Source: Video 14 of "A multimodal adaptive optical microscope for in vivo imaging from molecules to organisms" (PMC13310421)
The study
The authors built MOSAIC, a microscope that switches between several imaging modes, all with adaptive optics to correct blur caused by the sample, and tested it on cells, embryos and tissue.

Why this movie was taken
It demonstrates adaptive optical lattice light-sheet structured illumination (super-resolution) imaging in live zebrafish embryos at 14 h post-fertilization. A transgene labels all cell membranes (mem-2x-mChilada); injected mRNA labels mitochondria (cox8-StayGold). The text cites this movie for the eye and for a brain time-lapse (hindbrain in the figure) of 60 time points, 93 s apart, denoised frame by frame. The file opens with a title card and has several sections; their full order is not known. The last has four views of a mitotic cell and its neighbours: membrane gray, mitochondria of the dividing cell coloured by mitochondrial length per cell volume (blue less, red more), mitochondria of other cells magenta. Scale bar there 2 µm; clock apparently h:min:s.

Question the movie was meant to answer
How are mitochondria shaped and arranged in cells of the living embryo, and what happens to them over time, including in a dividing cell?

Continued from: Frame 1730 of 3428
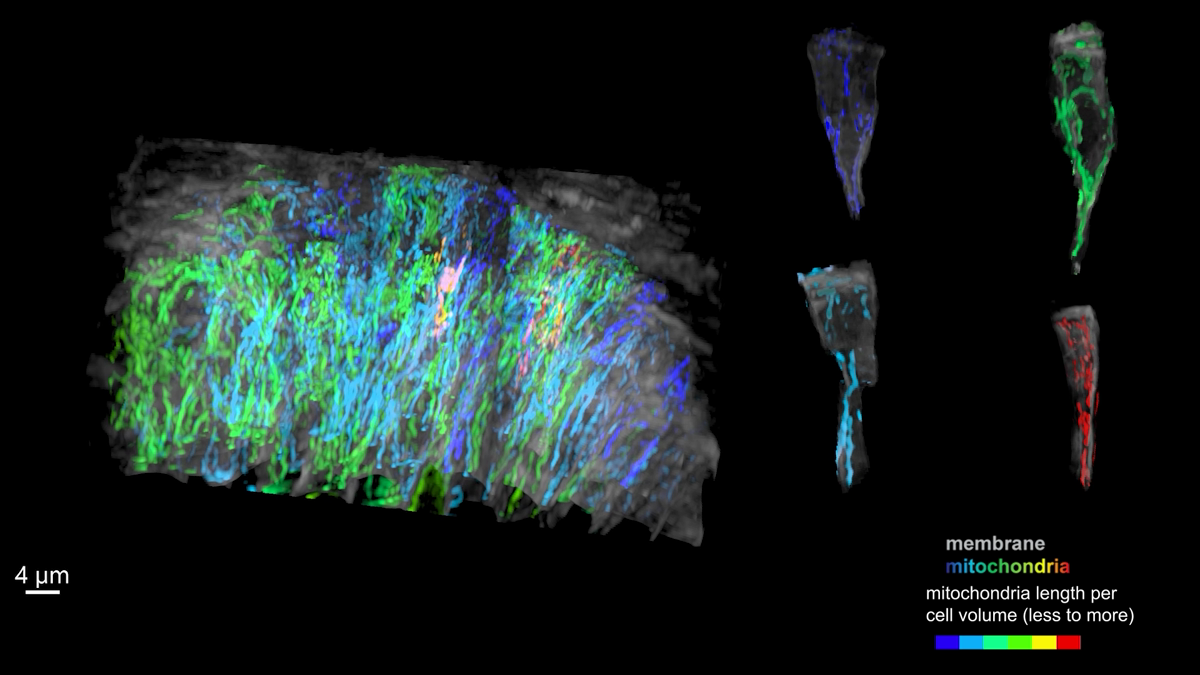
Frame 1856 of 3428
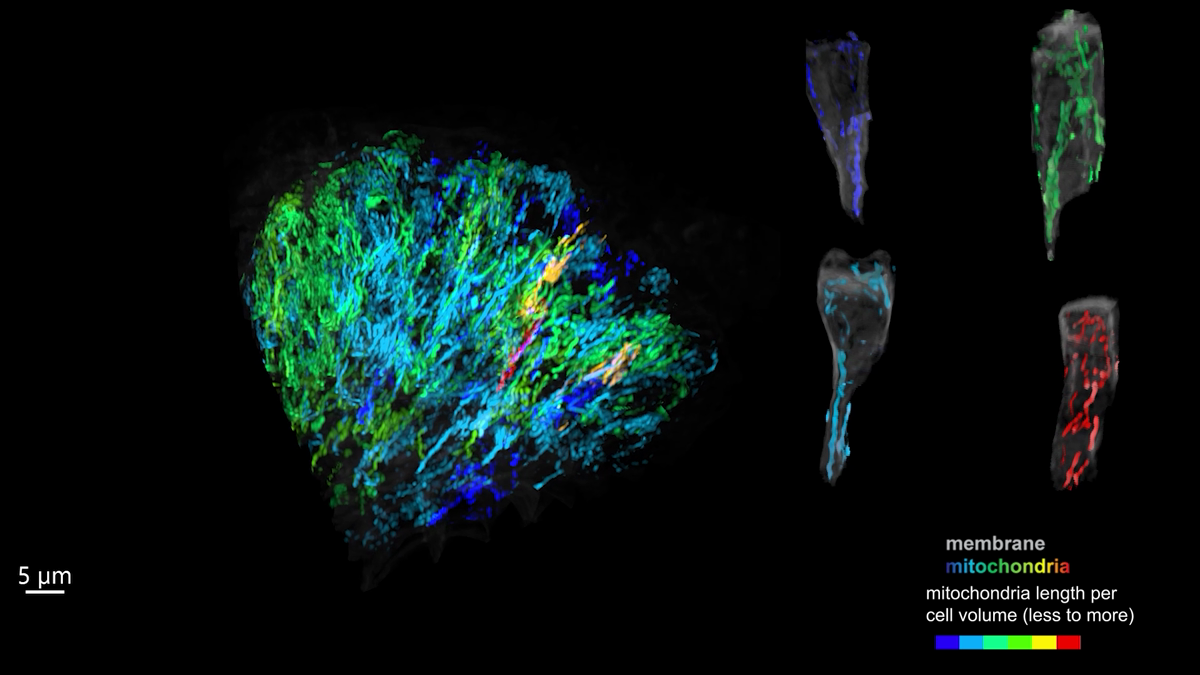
The brain cells keep the same columnar build and long mitochondrial strands. The block and the four isolated cells are only being rotated while the membrane display fades, so no biological time has demonstrably passed.

The new angles show that the cells are not simple round columns. The highest-ratio cell is a flattened slab, moderately broad from one side and thin from the other, but even its broad face is narrower than those of the two largest isolated cells. A small volume therefore still contributes to its value, although the lowest-ratio cell, little bigger in outline, holds visibly fewer strands. The high-ratio cell spreads its mitochondria as separate-looking segments across that face, whereas the low-to-middle cell funnels its mitochondria into long, closely paired strands in the stalk.

Across the block, strands tilt progressively from one end to the other, as expected if columns fan around a curved epithelium. Intermediate ratios cluster toward one end and lower ones toward the middle, with a few high-ratio cells scattered among low neighbours. Clonally inherited mRNA or regional differences in mitochondrial content could produce this, as could uneven detection.

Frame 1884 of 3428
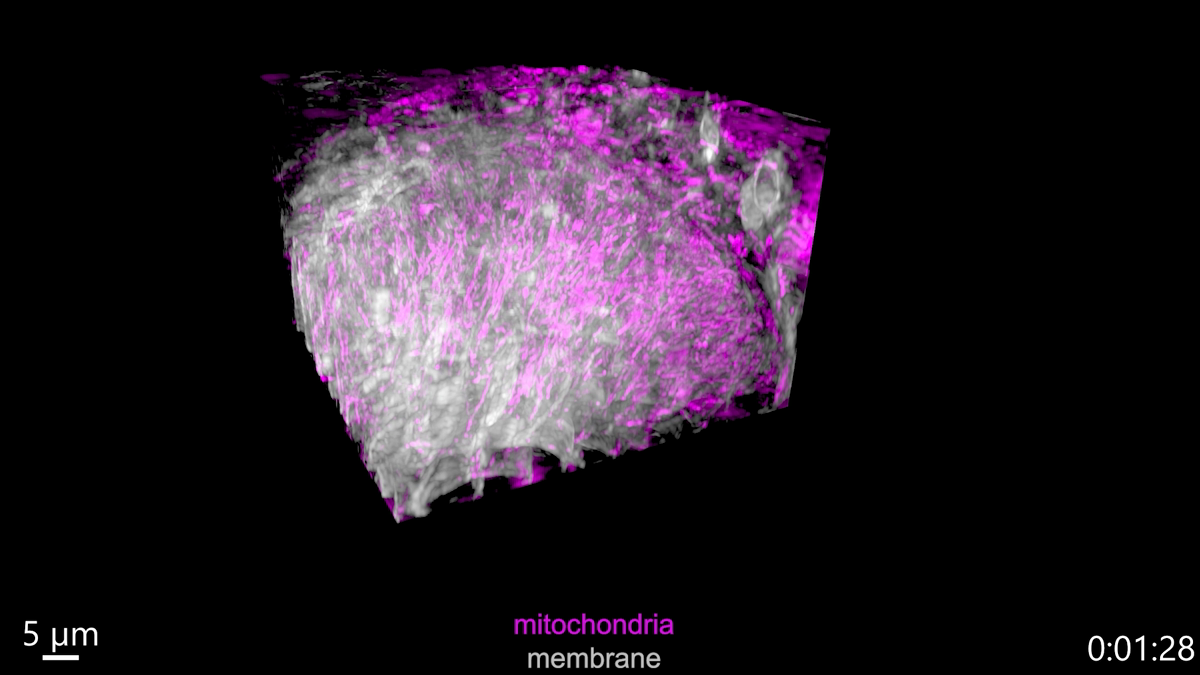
The brain tissue now enters its time-lapse, with the clock at 1 min 28 s, about one 93 s interval in. With one moment on view, no movement, fission or division can be read yet. It appears to be the same or a very similar block, so its different look comes from showing both labels in full.

The flat layer over the columns proves rich in cox8-StayGold signal. This corrects my impression of few mitochondria there: its cells were probably left out of the segmentation. Its signal is patchy and blotchy, unlike the long, fanning strands of the neuroepithelium beneath, as expected if broad covering cells, perhaps epidermis, spread mitochondria sideways.

Between the two tissues, at a dark cleft, sit a strongly membrane-labelled rounded-to-oval cell roughly 6 by 11 µm and a slimmer spindle. They could be neural crest or mesodermal cells moving along the neuroepithelium's surface; whether they travel in later time points would test that.

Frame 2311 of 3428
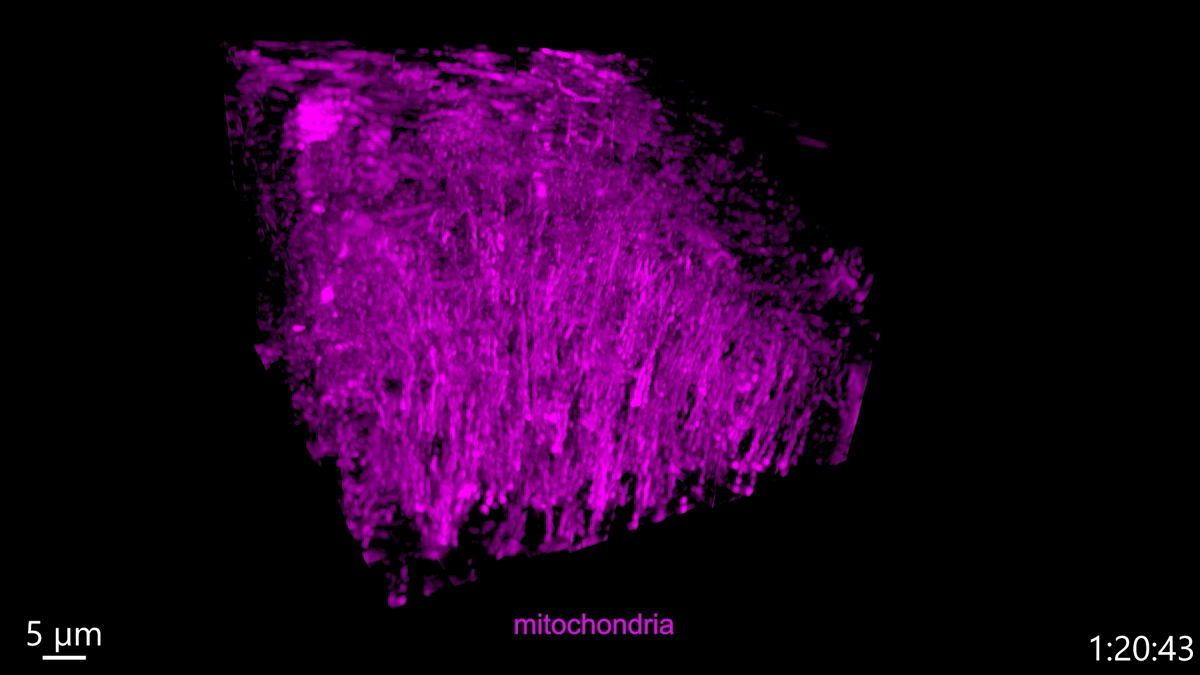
The neuroepithelium keeps its mitochondrial architecture for about 80 minutes: long cox8-StayGold strands still fan along the columns at 1:20:43, as they did at the start. The clock resets partway, so the same period is replayed with the membrane label removed; that loss is not biological. Fission and fusion typically act within minutes, so the lasting pattern is probably a balance maintained along aligned microtubules rather than a set of static tubules. Individual strands cannot be followed through the crowding and turning view, so remodelling and division remain unresolved here.

Cells at the cleft change far more than the columns. The large oval cell is still rounded but ragged at 0:13:31 and has lost its clear rim by 0:25:56; when the clock returns to zero at nearly the same viewing angle, it is whole again. Its loss is therefore a real change of position or shape, not an effect of rotation. The slim cell becomes broader and more rounded at about 0:13–0:26, then is a narrow spindle again near 0:50. Both fit motile mesenchymal or neural crest cells, though no path is traced.

In the covering layer, a compact, mitochondria-rich body about 5 µm across persists through the replay. It could be a small rounded cell or retained debris; its persistence alone cannot distinguish them.

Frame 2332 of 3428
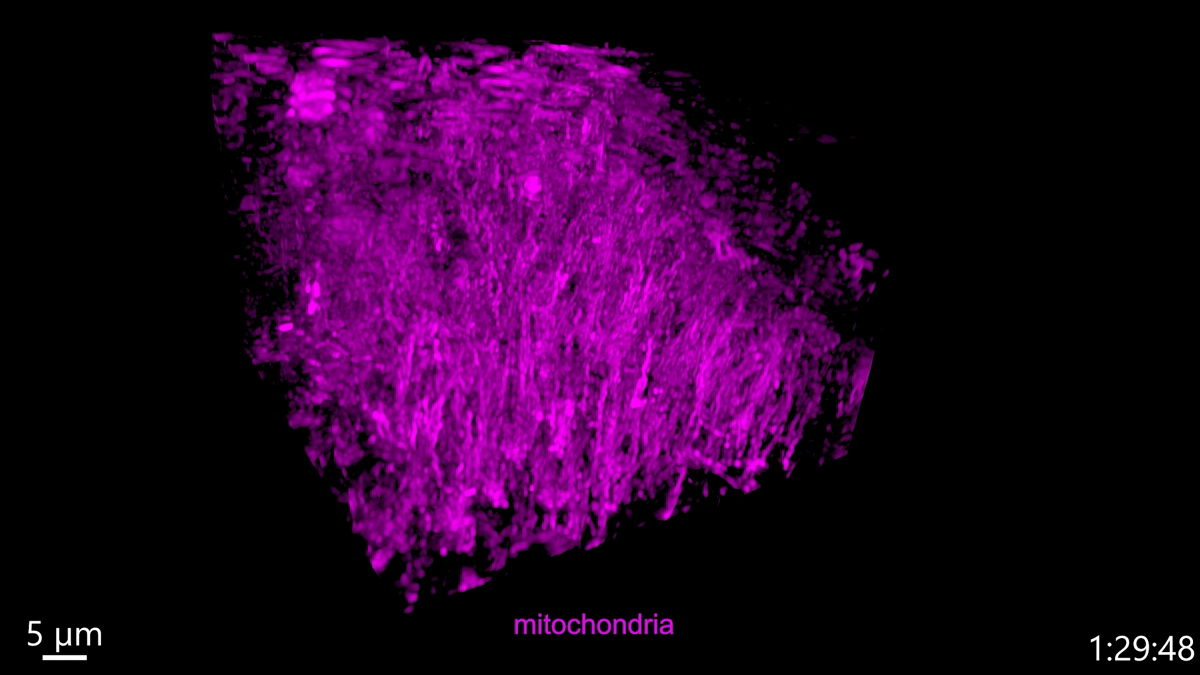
The neuroepithelium holds its columnar mitochondrial order through another nine minutes, to 1:29:48: cox8-StayGold strands still fan along the cells, with no wave of fragmentation. Individual strands change in detail between time points, as expected if mitochondria keep moving and remodelling, but none can be followed well enough to call fission or fusion.

Three local changes do last. Among the upper strands, a speck of about 1 µm at 1:20:43 becomes a compact, strongly labelled body about 2 µm across by 1:23:59 and stays there to 1:29:48; it could be clumped mitochondria or a labelled fragment of a cell. Close by, a mitochondria-poor pocket about 3 µm across is visible by 1:26:54 and remains at 1:29:48. A nucleus moving within its column, or a cell beginning to round, could push mitochondria aside; without membrane or DNA signal, and with the view slowly tilting, neither is established. Nearer the side edge, another compact body becomes a beaded string and then a small cluster, perhaps debris breaking up or clumped mitochondria separating.

The covering layer's rounded body persists, so it is a stable structure; its late banding may come from motion during acquisition rather than internal reorganisation.

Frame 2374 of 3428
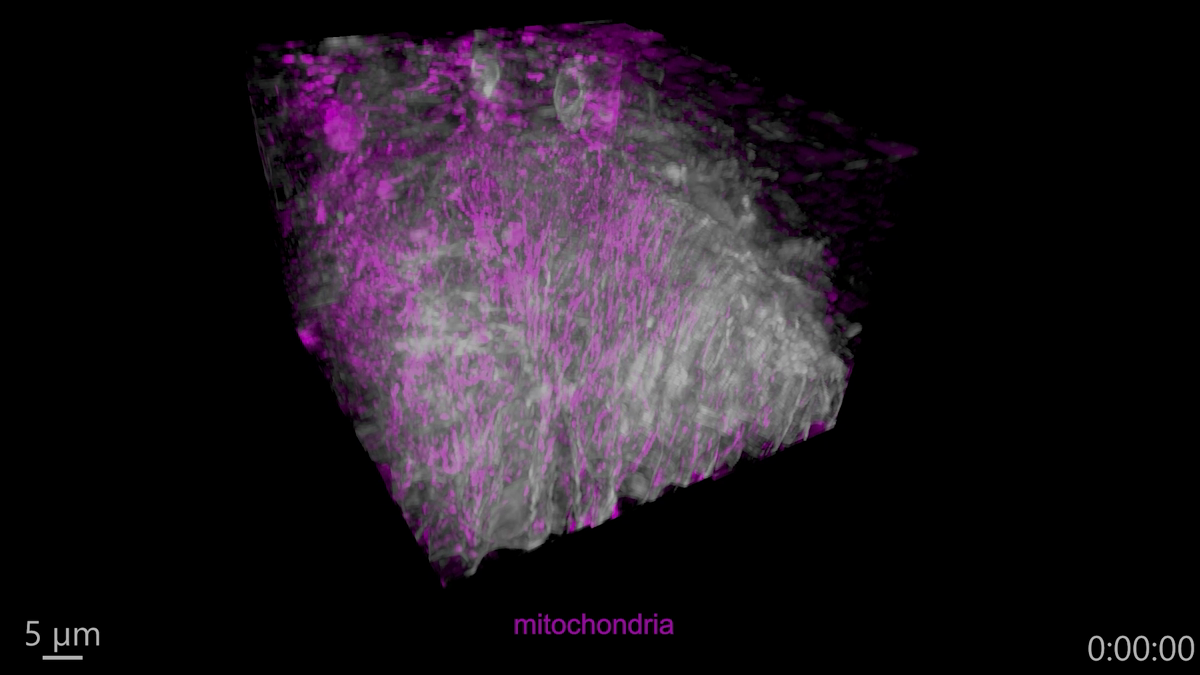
The brain cells do not advance here: the clock returns from 1:29:48 to 0:00:00 and the starting volume is held, then fades out, so neither the returning membrane signal nor the final dimming is biological.

Set beside the last time point, the starting state shows that the neuroepithelium began with the same long cox8-StayGold strands lying parallel to its membrane-outlined columns. That supports an arrangement maintained for about 90 minutes, though not that any individual tubule lasted. A few mitochondria break the pattern, including a hooked loop a few micrometres across near the lower side edge, perhaps curving around a nucleus. The side where membrane dominates is probably not mitochondria-poor, since strands filled it in the mitochondria-only view.

The covering layer's rounded, mitochondria-rich body is already present at time zero, so it did not form during the recording. The oval cell near the cleft has a strong membrane rim and a darker interior with little mitochondrial signal; its identity remains open.

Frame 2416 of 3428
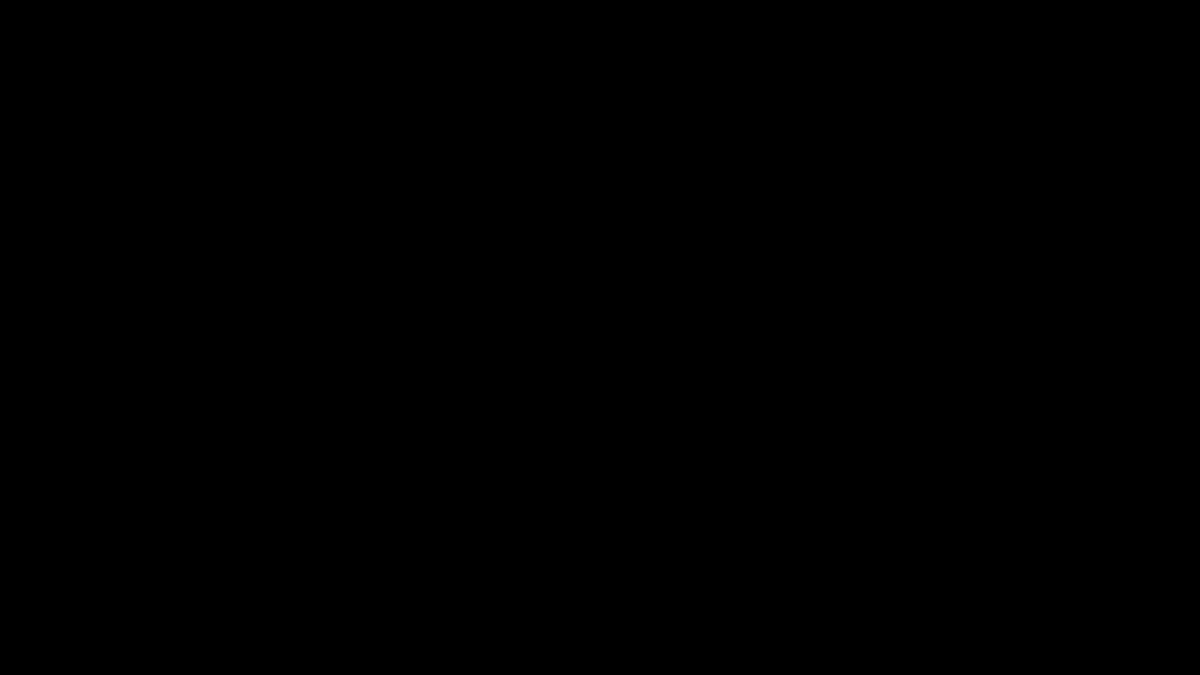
The brain cells do nothing measurable here: the held starting volume fades to black with the clock still at 0:00:00. Membrane and cox8-StayGold signals dim together across the whole block with the structures unchanged, so this is an editing transition, not bleaching, mitochondrial loss or cell death.

The brain time-lapse therefore closes with an orderly tissue-scale pattern but no division identified. That does not mean the cells stopped cycling. Neuroepithelial progenitors are known to round up for mitosis within a fraction of an hour, and a single such cell could easily be hidden among crowded neighbours whose long strands dominate the view. Isolating one cell would be a better test: its membrane should become rounder while its mitochondria leave the column-long arrangement. If they also shorten, persistent gaps between segments would favour fission over simple redistribution.

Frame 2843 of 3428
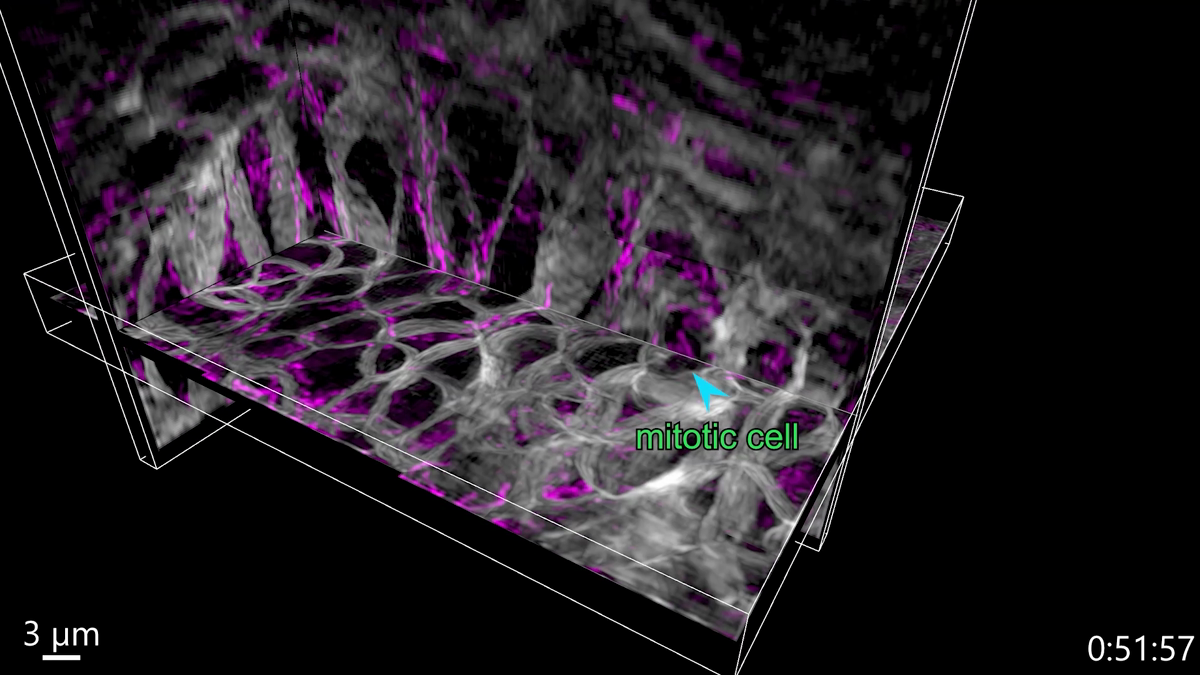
A neuroepithelial cell rounds up and divides just beneath the flat covering layers. At 0:19:51 the end of its column is already a wide, mitochondria-poor space between two upright membranes, and the authors mark the cell as mitotic from 0:30:33. By 0:41:15 its membrane bounds a nearly round profile about 11 µm across, with cox8-StayGold signal kept to the rim and one side of a clear core of about 8 µm. Cortical actomyosin and rising internal pressure typically drive such rounding, and the spindle and chromosomes, neither of which is labelled, probably exclude the mitochondria from the core.

The end of this state is quick. Mitochondria reach into the clear core by 0:44:01 and fill a smaller profile at 0:46:36; by 0:51:57 two mitochondria-bearing profiles lie either side of a membrane-rich wall. That sequence fits anaphase and cytokinesis, with both daughters receiving mitochondria, although this plane does not cut the furrow cleanly and part of the change could be the cell shifting through it. Whether Drp1 has shortened the tubules cannot be judged here.

Columns farther along keep straight, paired strands and the membrane mesh stays intact, so the epithelium accommodates the division without obvious disruption. The clock's fall after 0:52:07 is the recording run backward before it plays forward again in this closer view.

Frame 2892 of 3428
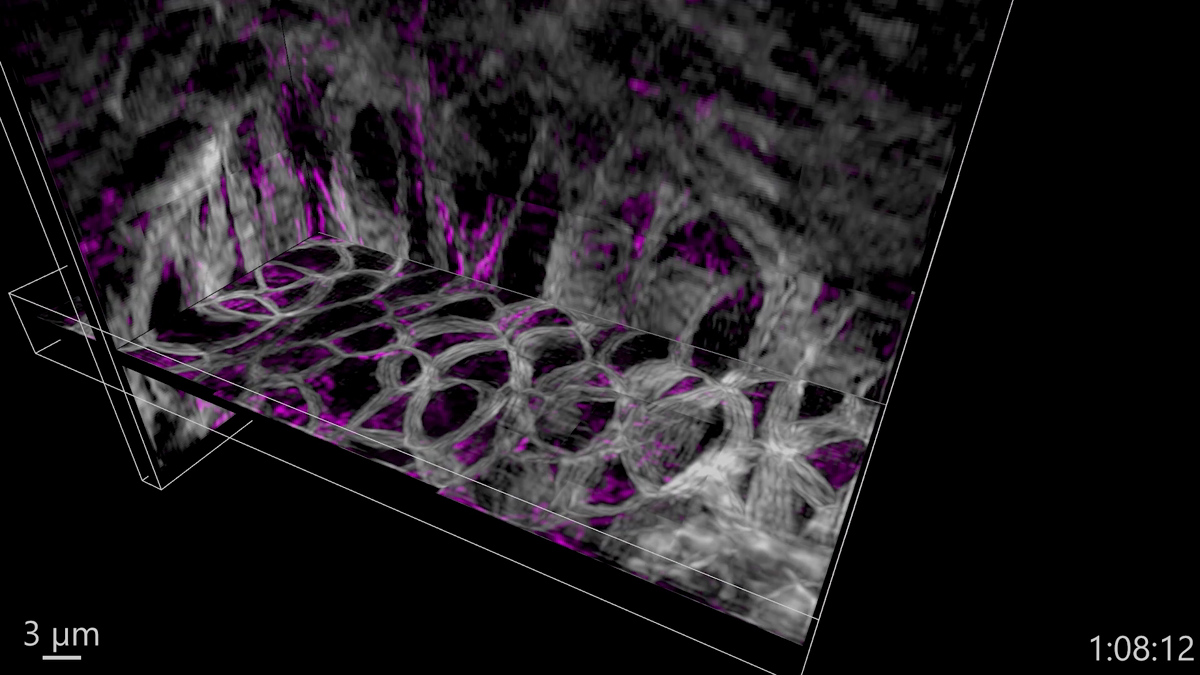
The site of the mitotic cell is taken over by narrower compartments as the epithelium rebuilds its columns. At 0:51:57 two mitochondria-bearing profiles lie either side of a membrane-rich wall, most simply two young daughters. From 0:54:32 the cut instead grazes a broad face of membrane about 6–7 µm wide, so neither daughter is outlined whole. The compartment beside that face keeps mitochondria along its edge and is taller and narrower by 1:05:14, as expected if a daughter is lengthening into a column again. The large clear core does not reopen, so the cell has left its rounded state for good, but the sharing of mitochondria between the daughters cannot be measured in this plane.

A dense arch of mitochondria just above and to one side outlasts the whole event. It was already beside the rounded cell before division, so it probably belongs to a neighbour rather than being pushed aside by the spindle.

Nearby, a large oval cell outline persists, while columns farther along keep V-shaped mitochondrial strands. The epithelium thus accommodates local reshaping without visible tearing. The final dimming comes as the clock stops near 1:08, so it is probably editing rather than signal loss.

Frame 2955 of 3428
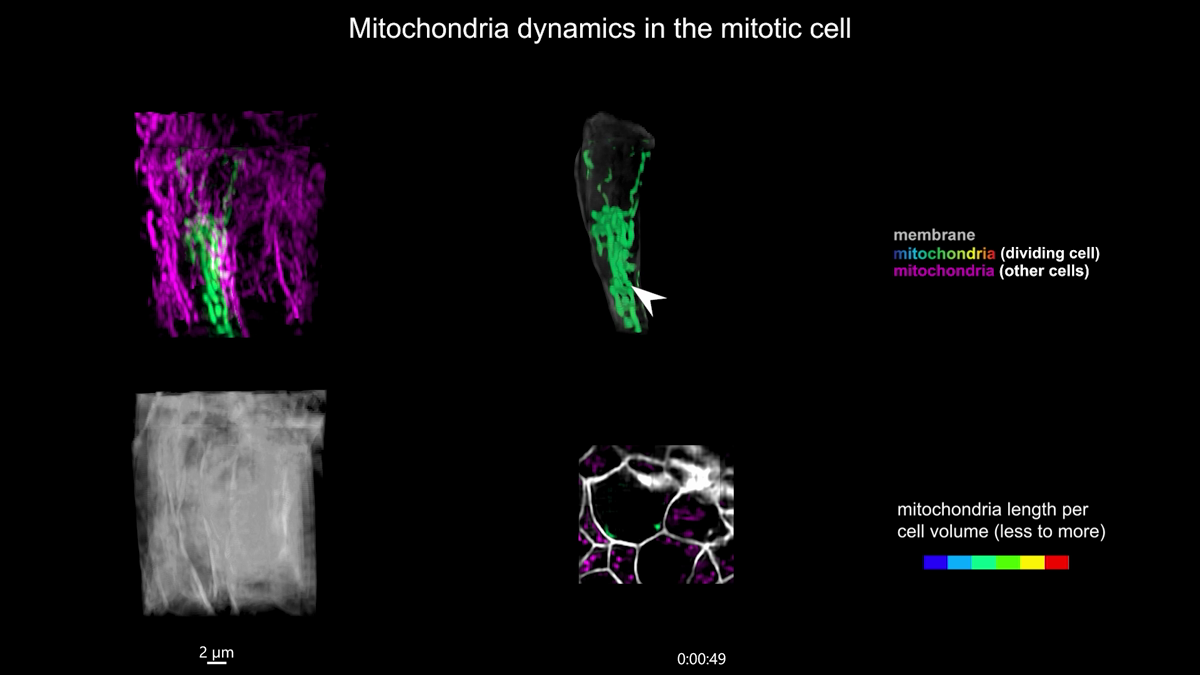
The cell that the authors identify as dividing is still a tall column, so this view, at 0:00:49, probably catches it before mitotic rounding. Isolated from its neighbours, it is about 23 µm tall as displayed and broad at one end, where a mitochondria-free space roughly 6 µm across probably holds the nucleus. Most of its mitochondria are packed below that space as long, closely aligned tubules in the narrower part, and only a few thin strands run up along the cortex. The cross-section agrees: its profile is wide and nearly empty, with cox8-StayGold signal only at the membrane, while some neighbours are full of mitochondrial profiles.

The nucleus probably displaces the organelles, and microtubules may hold them in line. Their tubular form gives no sign of Drp1-driven fragmentation yet. Length per volume starts on the third of the scale's six steps, but a later fall could reflect cell swelling as well as mitochondrial shortening or lost detection. The clock has returned to the start, so this may replay the recording in which a cell beneath the covering layers divided; the broad end here also lies next to a flat layer, but that the two are one cell remains to be shown.

